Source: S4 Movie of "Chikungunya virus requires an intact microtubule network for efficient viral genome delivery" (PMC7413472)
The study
The authors follow single CHIKV particles entering live BS-C-1 cells (green monkey kidney epithelial line) and test the role of the microtubule network using nocodazole, a drug that depolymerises microtubules.

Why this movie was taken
It is one of two example recordings from drug-treated cells, to be compared with untreated ones. Cells were pre-incubated for 2 h with 10 µM nocodazole, which stayed present; virus was added during imaging at 37°C. Red is DiD, a lipophilic dye in the viral membrane, loaded so densely that it is largely quenched; its brightness rises if the dye is diluted into another membrane. The cell itself is not labelled or shown. A computed track of the particle is overlaid, colour-coded by time from purple (start) to red (end). Single panel, epifluorescence, 1 frame per s, 100 frames, playback 10 frames/s. Clock and time colour bar are at lower right. No scale bar is visible.

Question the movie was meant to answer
How does a single virus particle move over time when microtubules are disrupted, and does its DiD signal change?

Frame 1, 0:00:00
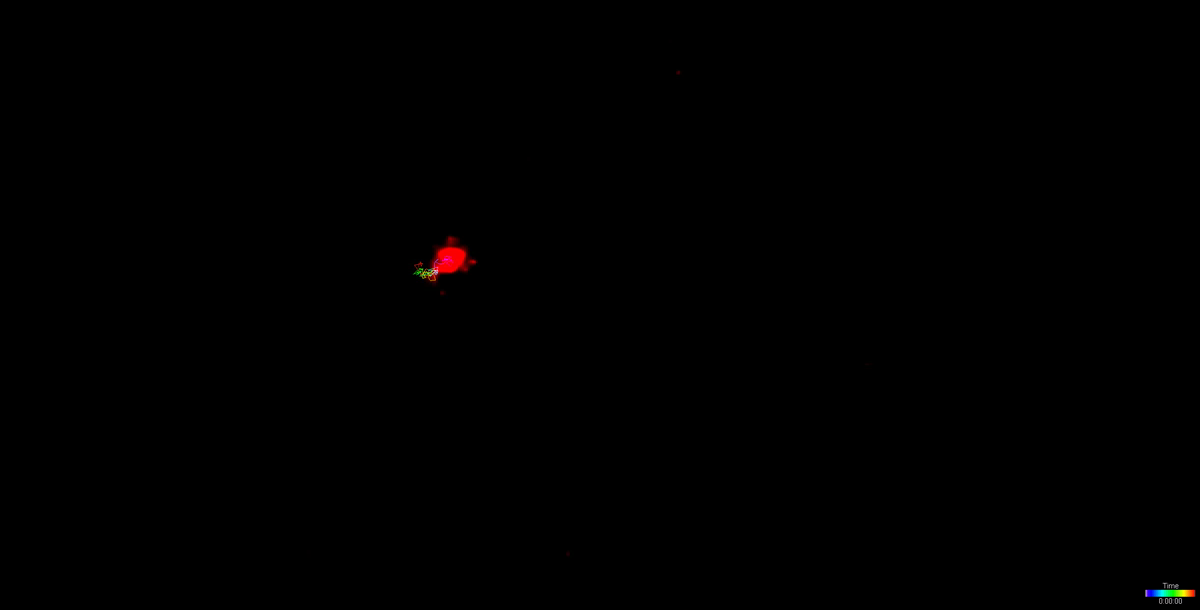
A chikungunya virion, an enveloped particle roughly 70 nm across, is being followed in an unlabelled BS-C-1 cell. From other work, CHIKV binds the cell surface, is taken up largely by clathrin-mediated endocytosis and reaches early endosomes, where acid makes its E1 protein fuse the viral envelope with the endosomal membrane and releases the capsid. Fusion, or hemifusion, lets the crowded DiD spread into that membrane and brighten. Dynein and kinesin normally haul such endosomes along microtubules in fast, directed runs. Nocodazole should have removed those tracks, so the test is whether the virus still travels and still fuses.

At time zero the DiD signal is already intense and saturated, far brighter than the few faint specks elsewhere, which may be quenched virions. The particle may therefore have fused already, but a heavily labelled virion or a clump would look similar, and saturation could hide a further rise. The spot's width reflects optical blur and display, not virion size.

The overlay already shows the whole coming path: a short displacement, then tangled, back-and-forth steps within a small area, with no long straight run. That fits confined movement without microtubule transport, although whether the particle is at the surface or inside an endosome cannot be seen.

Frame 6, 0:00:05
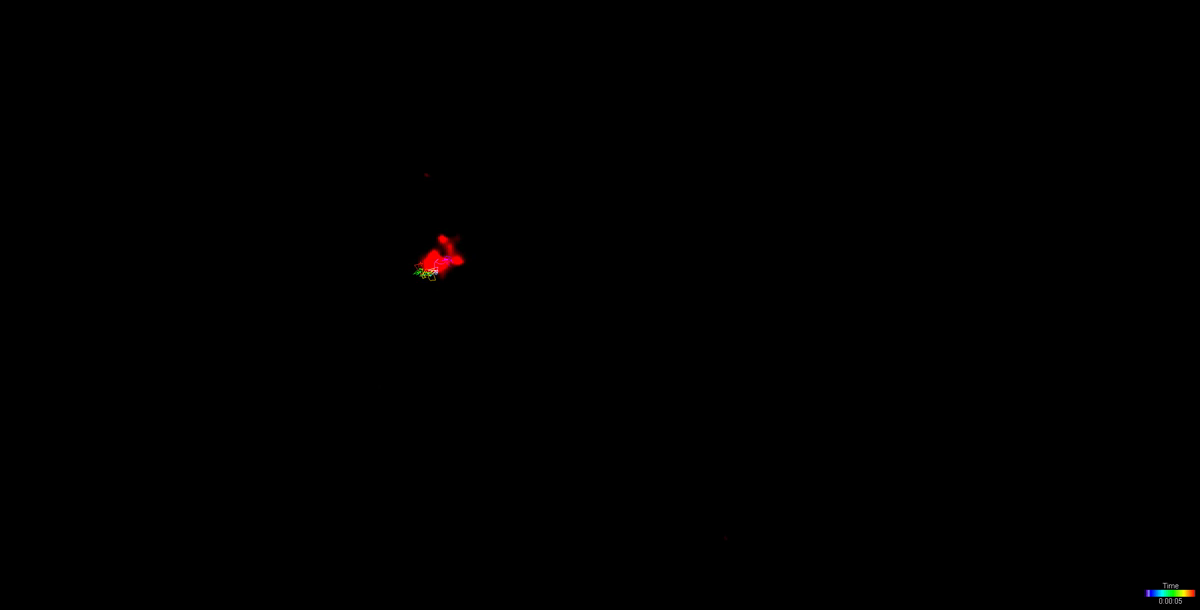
The virion stays almost in place, jittering about its starting point for several seconds before its signal shifts slightly toward the later tangled part of the track by 5 s. With microtubules presumably depolymerised, this is what a particle tethered to a receptor at the membrane, or held in a small vesicle within the actin-rich cortex, would do; thermal motion and membrane movement could produce such steps without a motor. Five seconds is too short to exclude a pause, which also occurs in untreated cells.

The DiD signal flickers up and down, and its outline breaks into changing lobes from second to second, with no sustained rise that would report fusion. Such fast, reversible changes probably reflect a weak signal with strongly stretched contrast rather than dye spreading or a virion splitting. This corrects my first note: the faint specks do not persist and are probably noise, so the apparent brightness is poor evidence for earlier fusion, and a still-quenched, unfused virion is quite possible.

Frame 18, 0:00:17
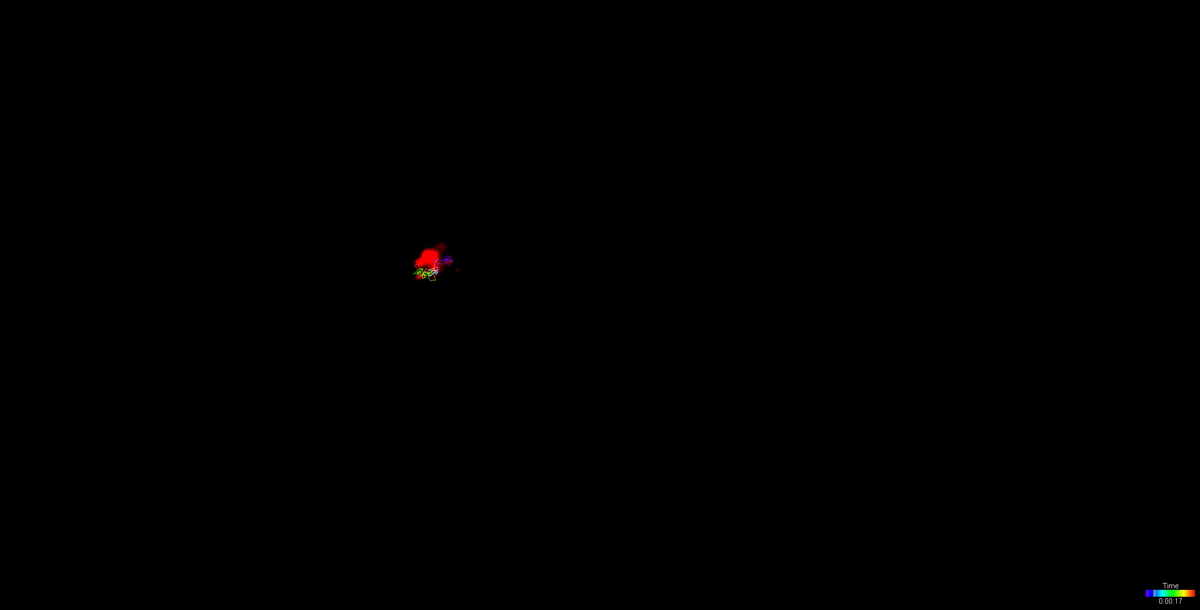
The virion lingers near its starting site until about 13 s, then makes a short hop of roughly half a spot width. Its signal straddles the old and new positions at 15 s and has left the start by 17 s, now lying over the edge of the region where the rest of the track tangles. The shift I reported at 5 s was only jitter, since the signal was back at the start by 7 s.

A pause followed by a small step fits a particle let go from a local tether, such as a receptor or the cortical actin mesh, and then diffusing. A push from actin, drift of the cell itself, or a brief pull along a drug-resistant microtubule remnant could look the same. The hop does not continue as a long run, and without a scale bar its speed cannot separate these.

DiD keeps flickering without a lasting rise, and at 17 s it is dimmer than at most earlier moments. Nothing here reports fusion, and the hop comes with no dequenching.

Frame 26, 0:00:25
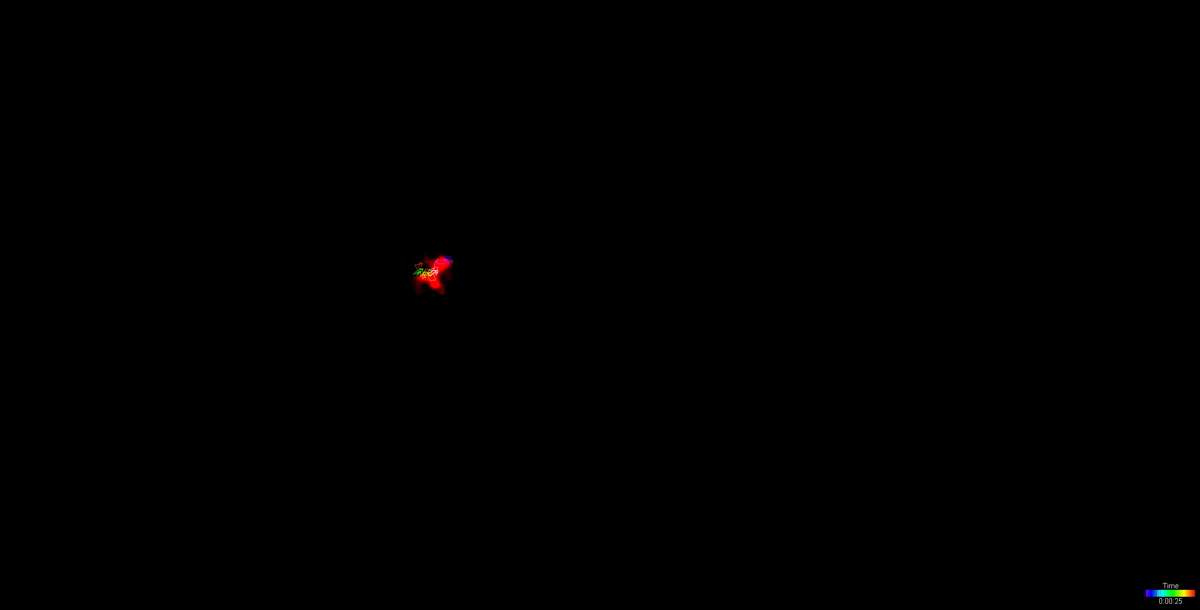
The virion stays where the hop left it: for these eight seconds its DiD signal lies over the near side of the tangled track, leaning back toward the start at 22 and 24 s but never centring there again. The hop was therefore a lasting change of place, as expected if the particle was released from a local tether and caught again nearby. It then makes no further run, which fits a particle or small vesicle jostled by membrane and cortical actin without sustained motor pulling. The lobes change too fast to be read as separate particles, and they blur the true position.

Since the hop, DiD has also been dimmer, on average little more than half its level during the first 13 seconds, and it nearly vanishes at 20 s before returning a second later. Fusion should brighten the dye, so this is not fusion. The virion has probably moved slightly out of focus, perhaps because the step also carried it deeper into the cell or because it was taken up into a vesicle, although a small shift of focus or the cell would do the same.

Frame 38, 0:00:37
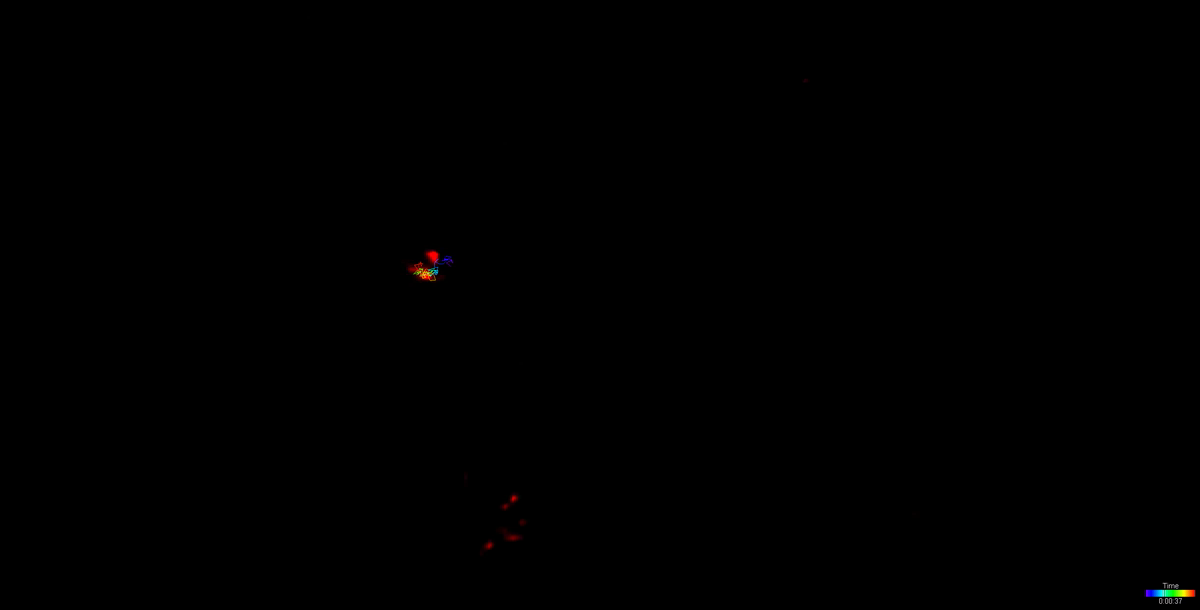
The virion remains caged for another twelve seconds: its DiD signal keeps covering the near side of the tangled path, reaching back toward the starting site at 31 s, and gains no net distance. Confinement this long fits a particle or vesicle held by membrane and cortical actin with no microtubule motor pulling it, though a pause or a still surface-bound virus would look similar.

At 37 s the signal shrinks into a compact lobe beside the track and a weak patch over the tangle's far side. This could be the start of a shift within the cage, but the lobes have rearranged from second to second before, so one frame does not show movement or splitting. DiD falls here rather than rising, so fusion is still not reported.

Faint distant specks appear at 33 s, vanish, then return elsewhere at 37 s. They may be noise, or possibly unbound virions drifting through the medium.

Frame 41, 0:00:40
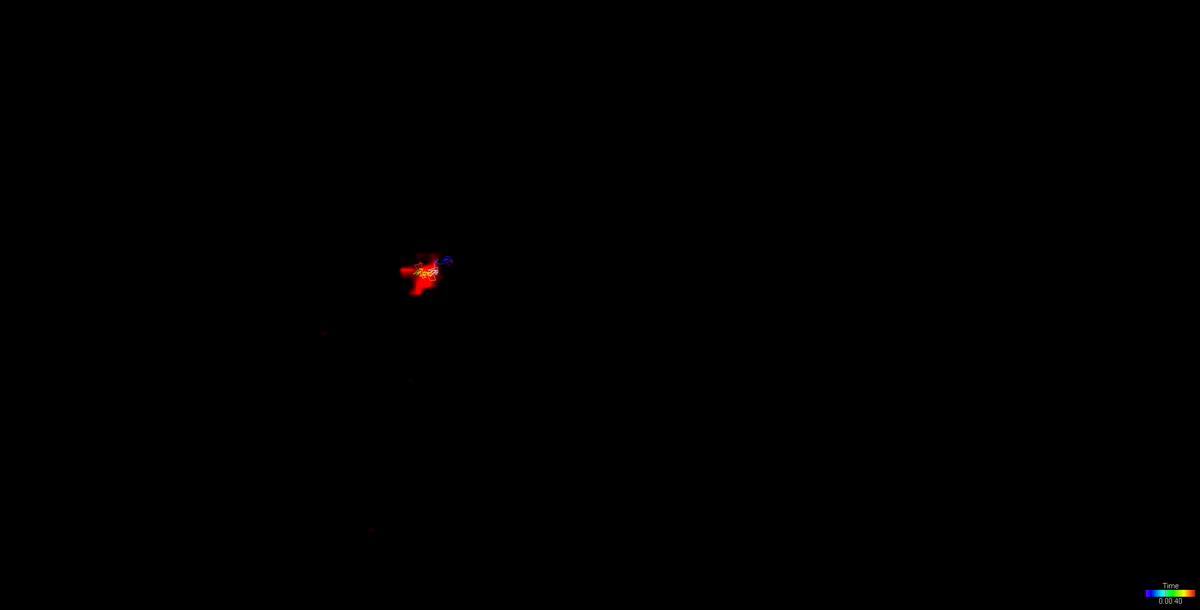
The virion stays in its cage, and the possible shift at 37 s did not happen: a second later its DiD signal was back on the side of the tangle nearest the start, and it was still there at 39 s. At 40 s the signal covers most of the tangle and reaches past its far and lower edges. This may be a small step deeper into the confined area, within the range expected for a particle or vesicle jostled by membrane and cortical actin, with no directed run.

DiD is also broader and stronger at 40 s than in the preceding seconds. Dye spreading into an endosomal membrane after fusion or hemifusion would begin with such a rise, but so would a return to focus or another swing of this unstable signal. Only brightness that persists would favour fusion.

The distant specks vanished within a second of 37 s, so stably bound virions are unlikely there.

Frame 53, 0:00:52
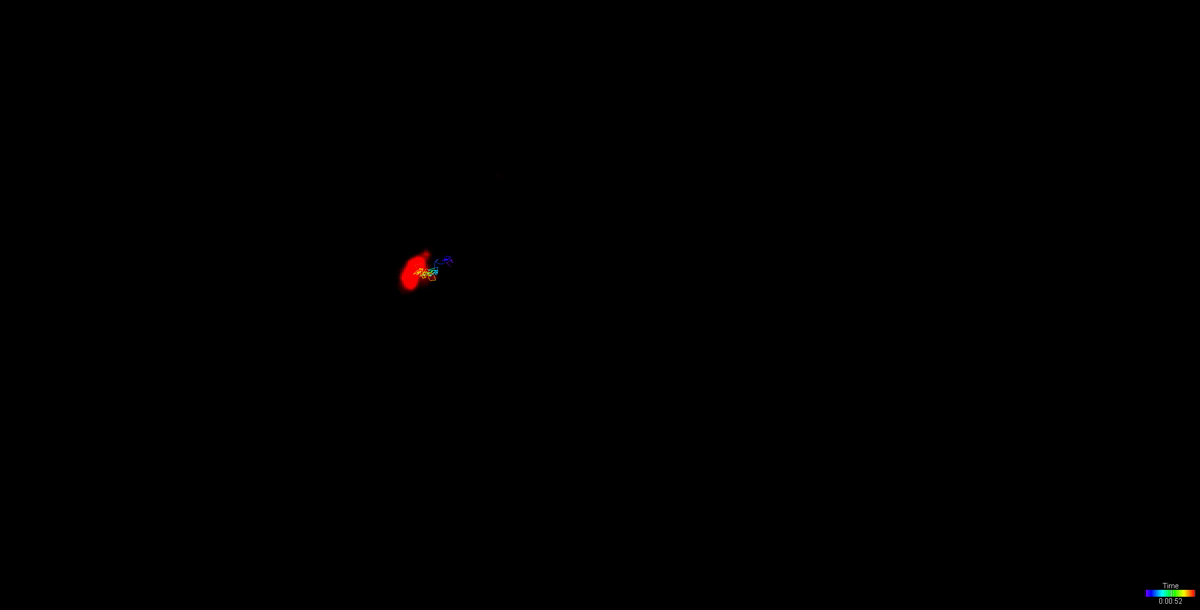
The virion has crept to the side of the tangle away from the start. The small step at 40 s held, and over the next ten seconds the DiD signal moved outward by about another third of a spot width, with no directed run. This slow wandering is what a particle or vesicle would do if diffusing in crowded cytoplasm, or carried with membrane and cortical actin, without a microtubule motor.

DiD then rises abruptly between 51 and 52 s, from weak patches to one intense, smooth-edged oval. Dye diluting into a cell membrane, probably that of an acidified endosome where E1 has been triggered, could begin this way. However, the signal was comparably strong in the first 16 seconds, and nearly so at 40 and 49 s, each time falling again. A rise that only regains a level seen before is weak evidence for dequenching; a return to focus or a second particle arriving could produce it. Persistence is the test, and hemifusion would look the same as full fusion, so capsid release could not be inferred either way.

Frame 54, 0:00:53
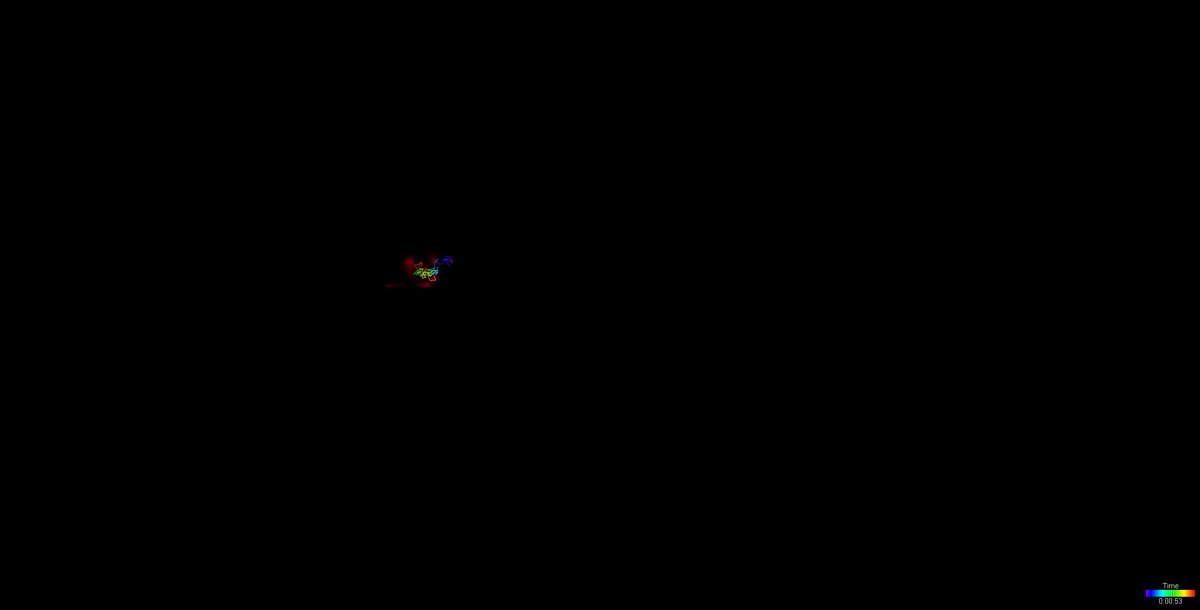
The virion's bright DiD flash lasts only about a second: by 53 s the intense oval has collapsed to faint, scattered patches around the track, weaker even than the signal at 50 s. The 52 s rise therefore fails the persistence test as a fusion event. DiD that has spread into an endosomal membrane cannot quickly become quenched again, so the endosome should stay bright.

The likelier causes are brief: a return to focus and loss of it, or a brighter virion or dye clump drifting past, since virus was added during imaging. Fusion at the plasma membrane could give a flash that fades as dye diffuses away, but CHIKV normally needs endosomal acid, and no spreading halo is visible here.

The remaining patches still lie mostly around the tangled track, with no sign of a directed run. They are too weak to show that the virion split.

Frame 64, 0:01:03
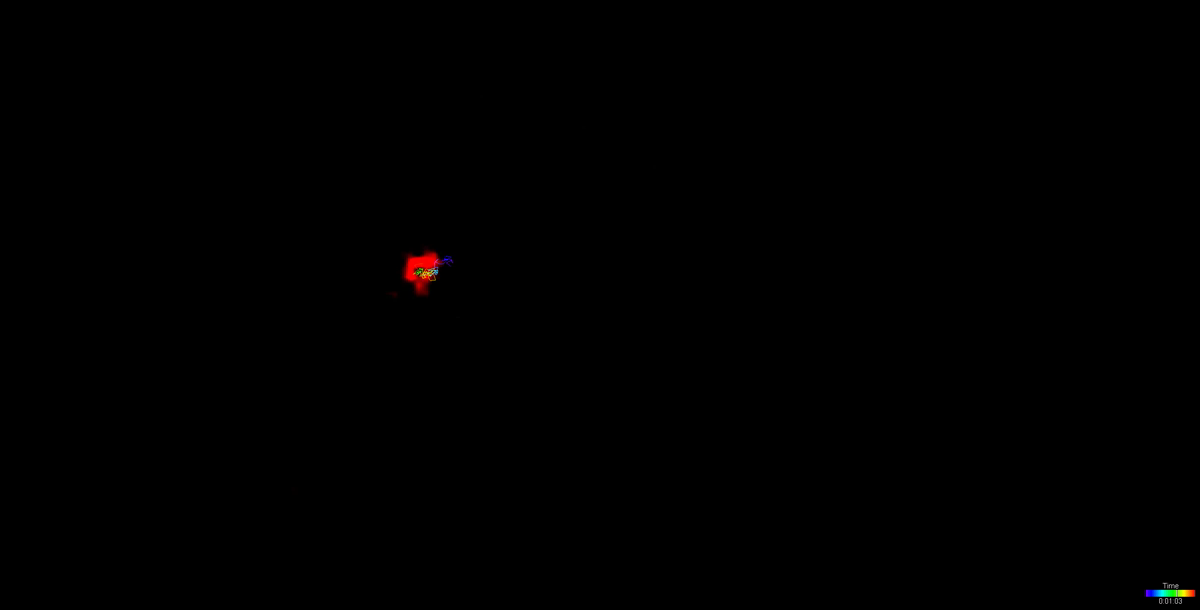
The virion stays in the same small area while its DiD signal swings repeatedly between strong and weak. It is bright again by 54 s, smaller by 56 s, reduced to ragged patches around 61 s, then at 63 s the strongest of this interval, covering much of the tangle. Because the flashes recur at the same site, the passing virion or dye clump I suggested for 52 s now looks less likely; one retained particle explains them better.

Quenching cannot reverse this fast in a membrane that already holds diluted dye, so the swings are not repeated fusions. Probably the particle or its vesicle bobs through the focal plane with membrane and cortical actin, or the stretched display exaggerates small fluctuations. Bright seconds are no more frequent than they were between 17 and 50 s, so nothing suggests fusion building up behind the swings, and 63 s would need to last.

The signal stays on the side of the tangle away from the start, where it has been since the slow outward creep of the 40s. The particle is being held or slowed there, with no directed run.

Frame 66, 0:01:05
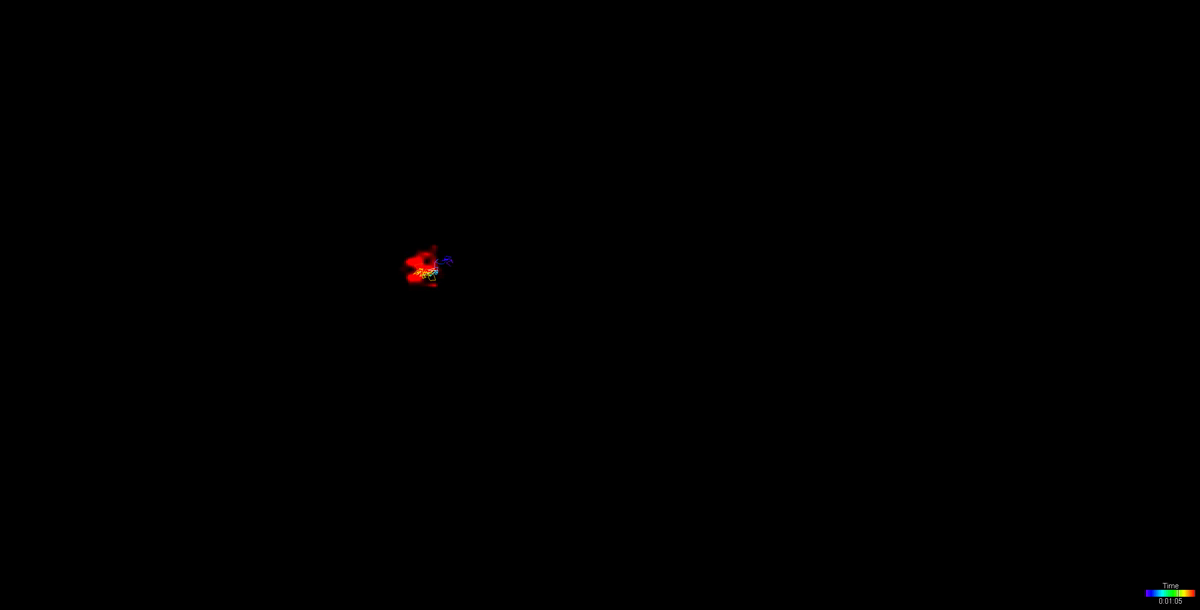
The virion stays caged, and nothing in these two seconds amounts to a step or a fusion event. The strong DiD signal of 63 s does not hold: by 64 s it is weaker and ragged, and at 65 s it partly recovers as bright lobes around the tangle. This counts against 63 s as the onset of dequenching, since dye diluted into an endosomal membrane should stay bright. Small focus changes as membrane and cortical actin move, or noise in a weak signal, remain the likelier causes. Fusion hidden beneath such swings is still not excluded.

The dark gaps between lobes at 65 s should not be read as the lumen of a DiD-lined endosome, or the lobes as separate virions, because the pattern rearranges within a second. The signal still lies mainly on the side of the tangle away from the start, so the particle remains locally held, with no sign of motor-driven transport.

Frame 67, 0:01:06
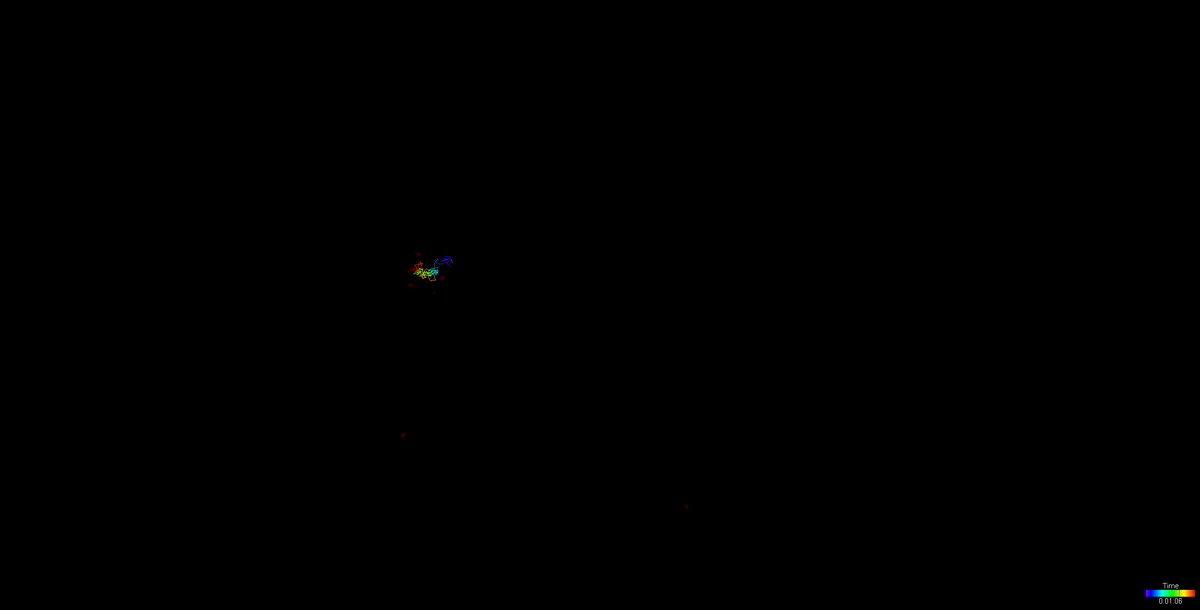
The virion's DiD signal collapses within one second, from bright lobes at 65 s to a few barely visible patches around the far side of the tangle. This repeats the drop at 53 s and further weakens any reading of the 63 to 65 s brightening as fusion, because dye diluted into an endosomal membrane would not quench again this quickly, and bleaching should not be so abrupt and reversible. A brief loss of focus or an unstable, heavily thresholded signal is likelier. The weak distant specks that reappear now, as they did in the dim frame at 37 s, suggest noise more than other virions.

With the signal gone, the final stretch of the computed track is exposed: a small loop beside the tangle, only about one bright-spot width from the start. The particle's whole path is therefore slow, back-and-forth wandering, as expected for a virus or vesicle held by membrane and cortical actin without sustained microtubule transport. The scattered patches are too faint to show that it moved or broke up.

